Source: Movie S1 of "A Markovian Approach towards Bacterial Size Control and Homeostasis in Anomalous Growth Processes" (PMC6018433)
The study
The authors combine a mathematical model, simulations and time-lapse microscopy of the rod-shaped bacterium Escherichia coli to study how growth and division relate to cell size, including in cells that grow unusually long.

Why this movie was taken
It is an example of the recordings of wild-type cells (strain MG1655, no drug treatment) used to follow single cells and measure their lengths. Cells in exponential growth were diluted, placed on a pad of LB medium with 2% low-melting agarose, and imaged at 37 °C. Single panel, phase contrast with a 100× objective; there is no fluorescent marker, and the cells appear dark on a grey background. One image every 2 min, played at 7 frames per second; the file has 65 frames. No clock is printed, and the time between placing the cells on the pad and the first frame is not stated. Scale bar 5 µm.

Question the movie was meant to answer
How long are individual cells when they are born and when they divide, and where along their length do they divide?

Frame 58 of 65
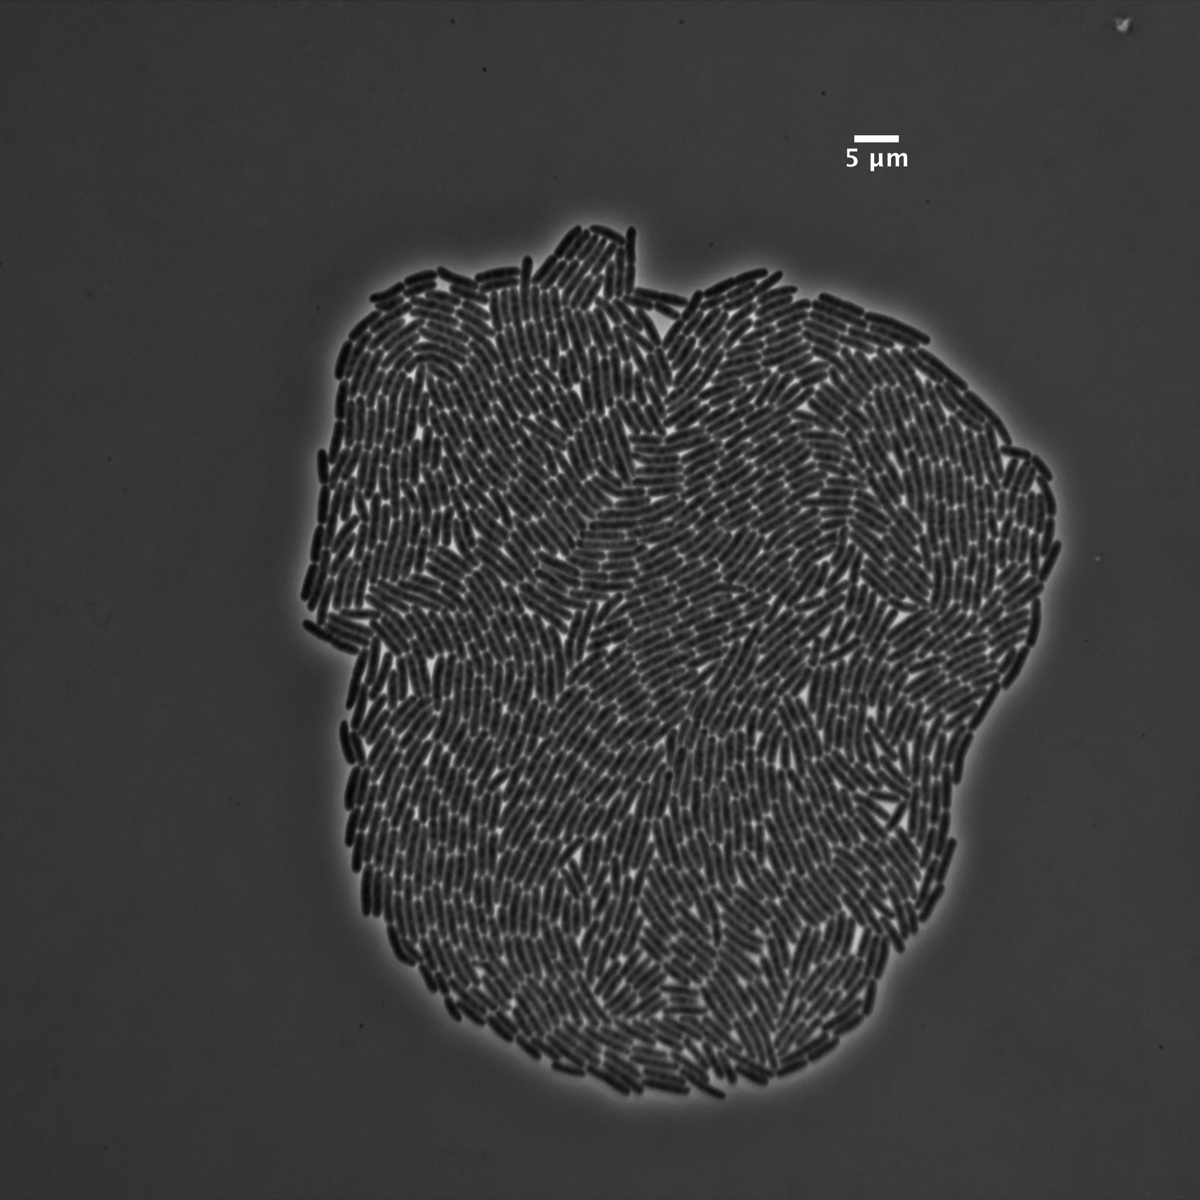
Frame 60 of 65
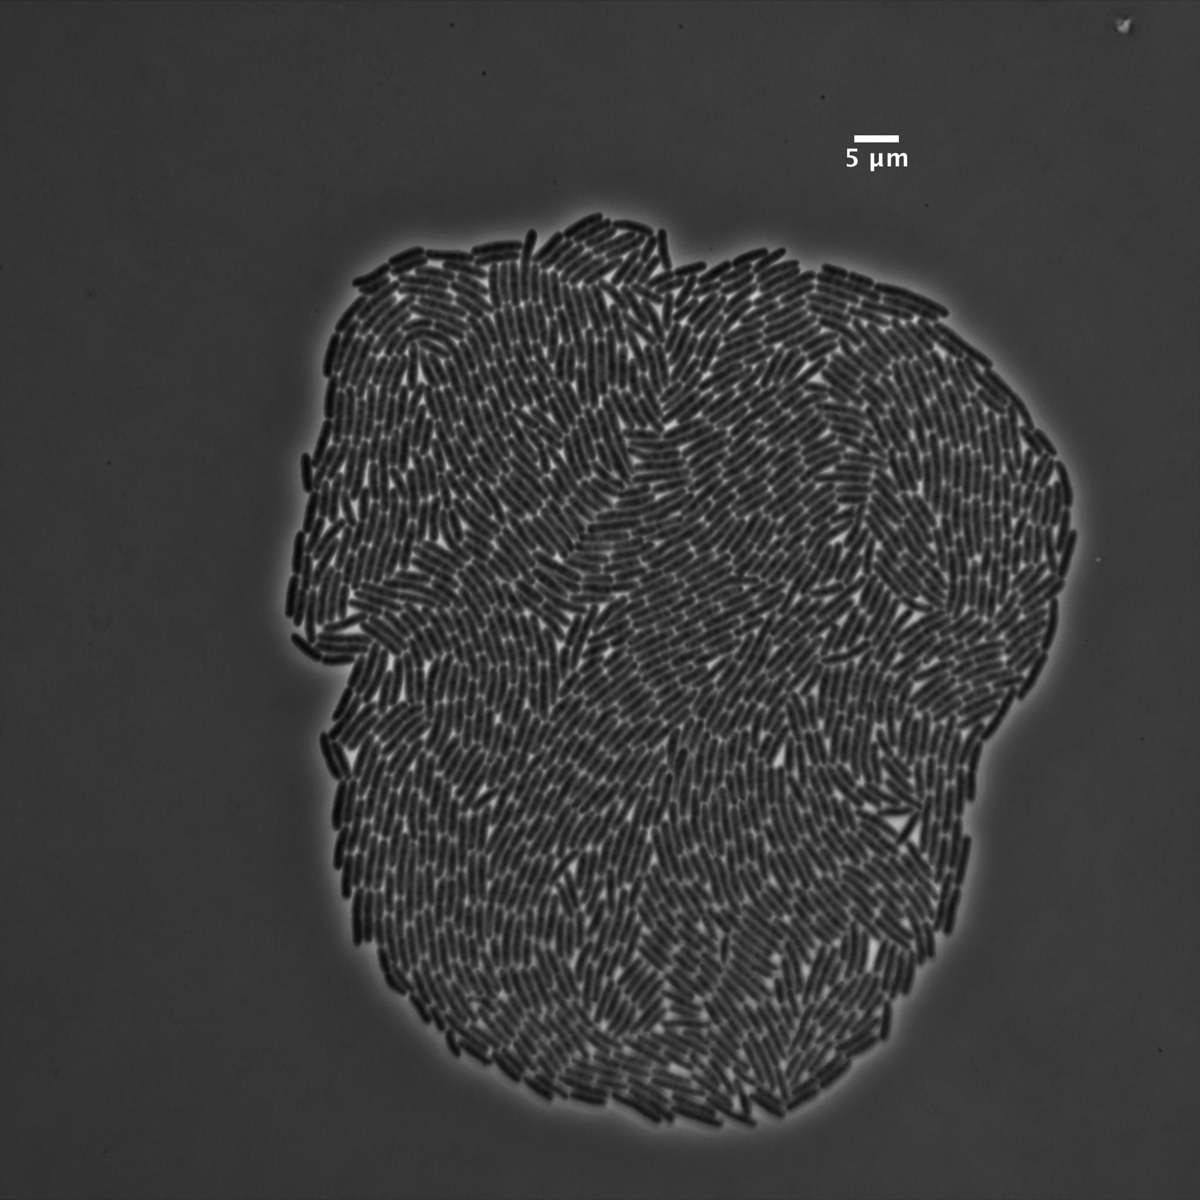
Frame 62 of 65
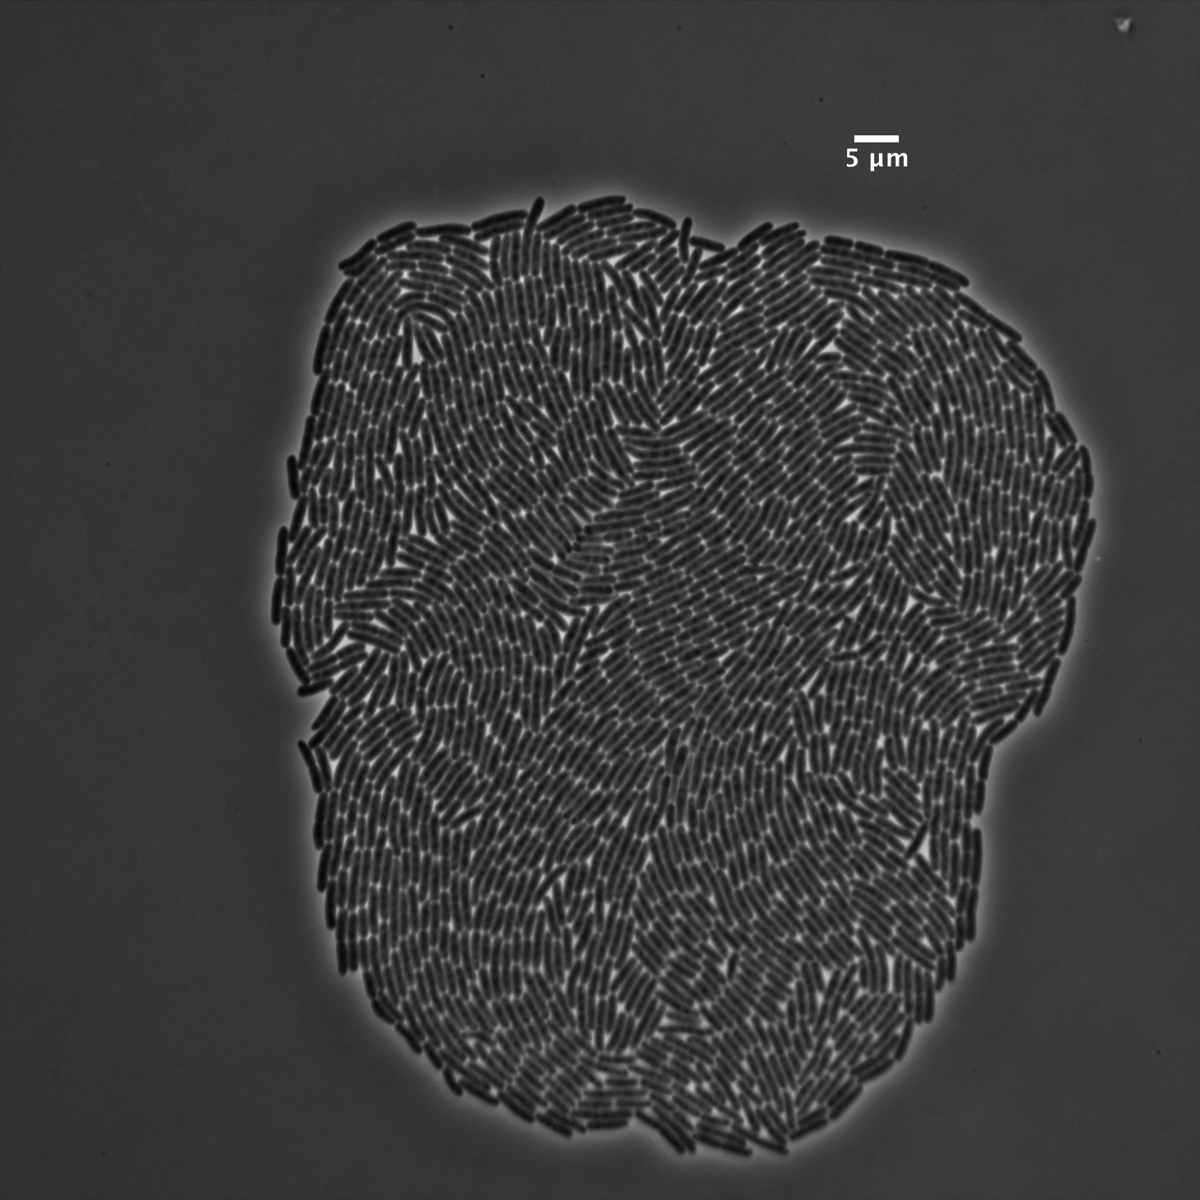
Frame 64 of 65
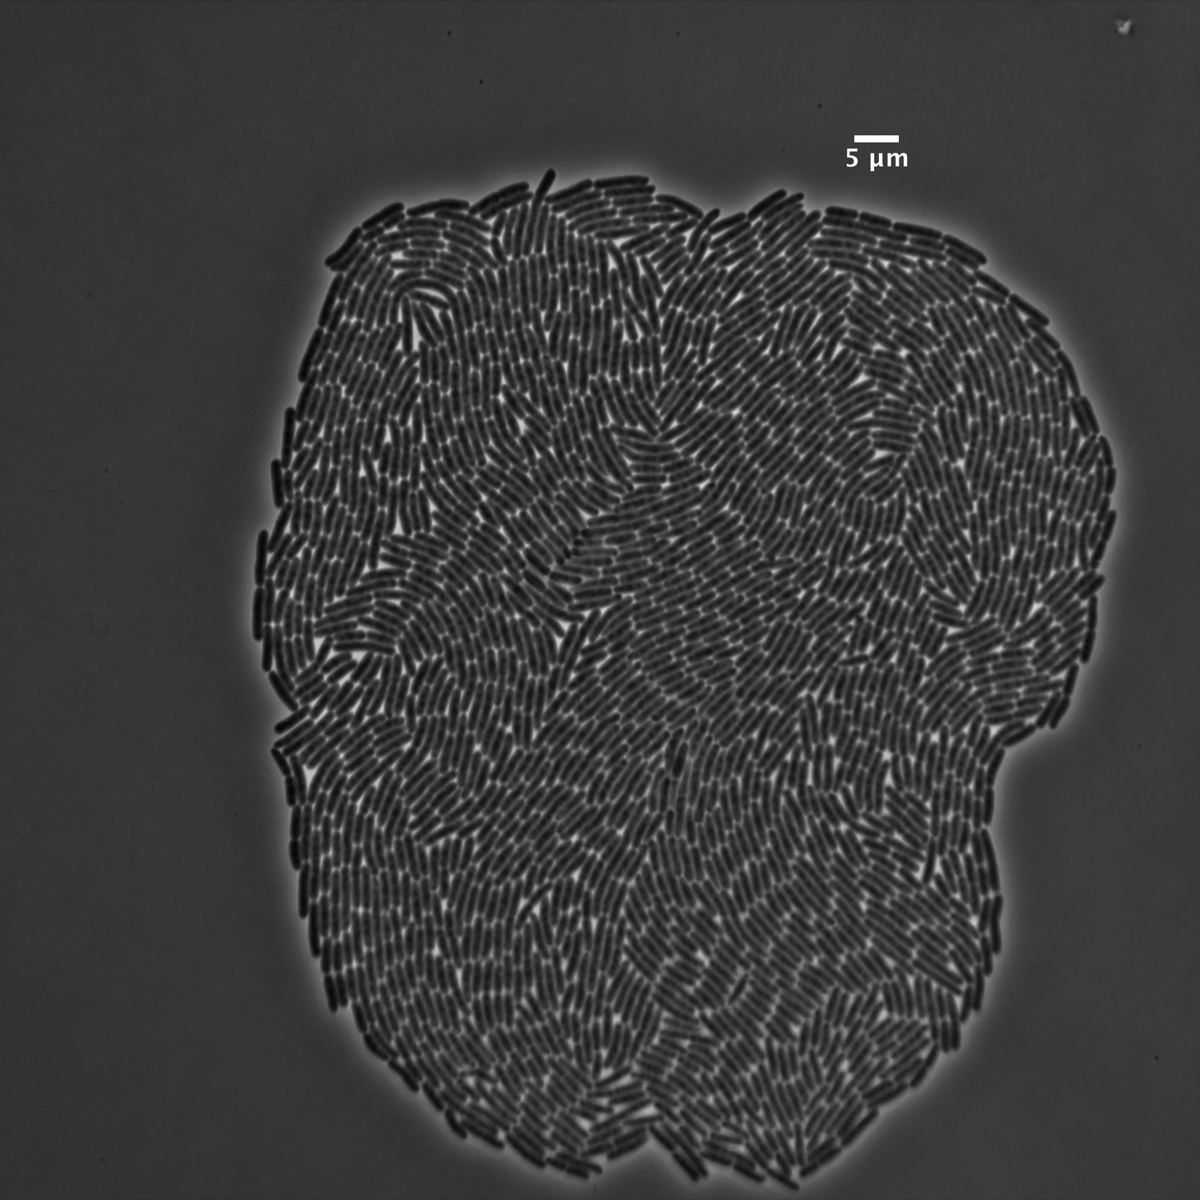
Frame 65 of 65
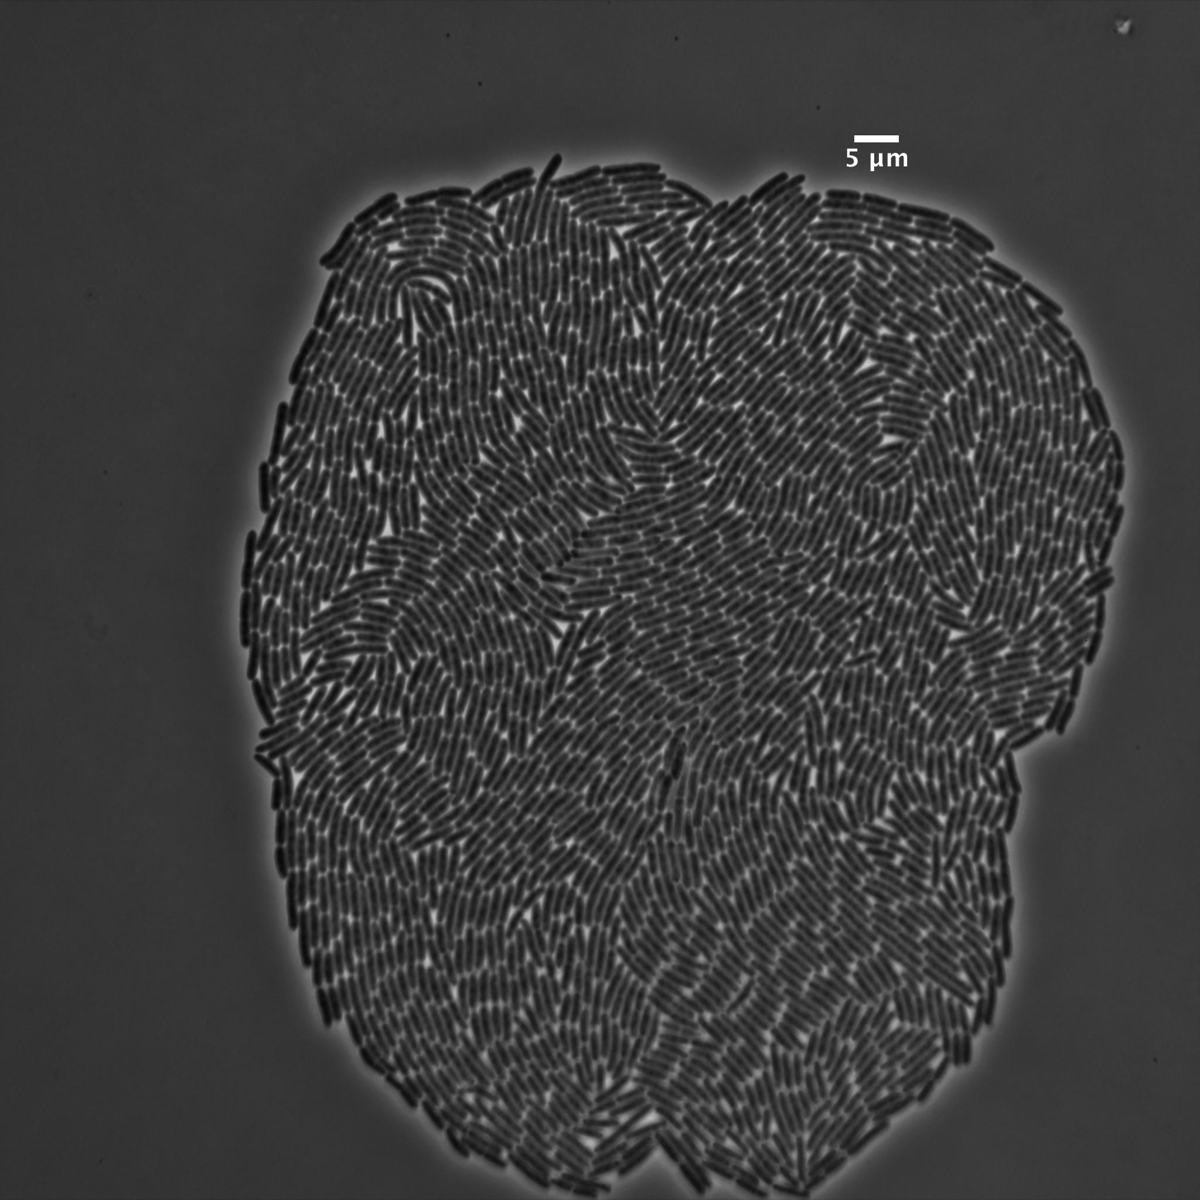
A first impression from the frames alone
Possible first out-of-plane tilting at two separate sites, one of them along a patch boundary. From about frame 62 one rod becomes darker while a neighbour looks paler and less sharp. Separately, some rods in a parallel stack look slightly pale from about frames 58-60, and by frames 63-65 a row of dark poles lines that stack's boundary. Both sites lie roughly 10 µm from the centre. From other work, central compression drives verticalisation or escape into a second layer. Inference: the misaligned boundary may focus stress so that several poles lift together, not just one cell. Defocus around frame 61 weakens the early pale sign; the dark features persist after it.

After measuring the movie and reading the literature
Two spots where crowded bacteria may begin to overlap
At one of two examined spots in a crowded one-layer colony, bacteria appear to slide over one another in the last minutes of the movie, the known first step towards a second layer, while at the other a row of cell tips darkens along a boundary without clear proof of lifting.

A flat E. coli colony under agarose must eventually leave the plane: all cells grow, but only edge cells move freely. This movie probably catches the first moments of that change at one of the two sites proposed. No depth images exist, so height is inferred throughout, and everything rests on one colony.

At site A, just below the centre, a thin pale rod appears beside darker neighbours by about frames 52-58, and by frames 64-65 two dark rods overlap beside a grey strip without the usual bright gap. Ranked within each frame, A is in the darkest 0.06% of interior places in frame 57 and 0.13% in frame 65, though only the darkest 12% in frame 64. In frame 65 it holds the only significant cluster of extreme minima (p = 0.008). Local in-plane expansion falls to about 0.020-0.022 per minute against 0.028, as expected if growth enters depth, but it was also low in frames 46-50, and the whole colony does not slow. I take overlap at A as very likely.

At site B, dark poles line a sharp change in cell direction, with pale rods beside them. The row is plain to the eye and measurably dark in frames 63-65. Yet no cells are clearly stacked, late expansion is normal, and 1 to 3 of the other 10 or 11 misaligned regions reach equal darkness in each of those frames. Tilting is about even odds against poles simply touching in one plane.

The idea that misaligned boundaries focus stress is not supported. The darkest 1% of places lie in such regions in 0 of 29, 2 of 31 and 1 of 32 cases, fewer than their 14% share, and site A is not poorly aligned. Pressure was never measured. Nor did either site clearly arise at the seam where the two founding colonies met, although tracking that far back is uncertain.

The source paper uses the recording for cell lengths; Figs 1, 4, 5 and S5 show no out-of-plane growth. The phenomenon itself is known. A near-identical phase-contrast study of the same strain reports central dark spots as the layer buckles and suggests that defects may relieve stress. Grant and colleagues found invasion at a relative distance of about 0.2 from the centre; here the sites lie at 0.23 and 0.28.

So A is an ordinary onset of layering. What is left as possibly new is a single row of darkened poles, which only depth imaging of many colonies could settle.

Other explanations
1. Poles touching in one plane and merging optically as gaps close: about 35-40% for B, under 5% for A. It fits B's modest darkness, normal expansion and the equal darkness of other boundaries. It explains the pale rods less well.
2. Focus drift: about 5% for A, 10-15% for B. Frame 61 is softer, but contrasts were ranked within frames and the features are strongest in sharper frames 63 and 65.
3. Edge halo or shading: explains window (689,1158) at the bottom cleft. Excluded for A and B, which lie more than 300 px inside.
4. Dying or less dense cell: about 5% for A. It would give a pale rod, but not two overlapping dark ones.
5. Seam between the two merging founder colonies as the cause: about 15%. For: Grant et al. often saw invasion at the contact point. Against: tracked back to frame 24, A lies in the lower colony and B in the upper one, roughly 5 µm or more from the contact. Such long patch tracking is uncertain.

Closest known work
Nearest, opened: PMC6180060. Same strain MG1655, 2% agarose, 100x phase contrast. The middle of the colony turns phase dark ('dark spots') as the layer buckles into the third dimension, and defects are proposed to let it relax stress. Differs: M9 medium, analysis stops at buckling, and no row of poles along a boundary in the passages read.

PMC4208374 (Grant 2014, opened). Same: E. coli between glass and agarose, invasion near the centre at relative distance of about 0.2, often at the contact point of colliding colonies; area growth slows after invasion. Differs: confocal, first escape site, no patch boundary analysis in the passages read.

PMC5856753 (passages read). Second layer at the centre, onset set by adhesion.

PMC6411370 (passages read). Pressure-driven buckling on hard agar.

PMC11416667 (passages read). Disorder at lineage boundaries, stops at the layer transition.

PMC11754464 (abstract only). Layer formation and polar order in Myxococcus.

Left as new: only the possible darkening of a row of poles along one boundary, unproven as lifting.

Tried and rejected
Against the reading:
- Whole-colony area growth shows no slowing (0.0250-0.0258 per min), so any loss into depth is local at most.
- Strict extreme-minimum clustering found A only, not B.
- A ranks only in the top 12% in frame 64.
- A's expansion was already low in frames 46-50.
- B has no late expansion deficit; a low value in frames 54-58 (4th-12th percentile) did not persist.
- Other boundaries match B's darkness in frames 63-65, and the darkest windows avoid boundaries.
- A does not lie in a poorly aligned place late on (48th-67th percentile of order in frames 59-65).

Method failures: raw darkness maps were dominated by edge cells and were replaced by locally normalised minima. The edge-strength map did not single out the sites. Seam origin was not supported. A check failed on a script error and was rerun as a check.

Correction: my first draft said other misaligned regions show nothing comparable. That rested on a strict test that also missed B; a check shows it was wrong.

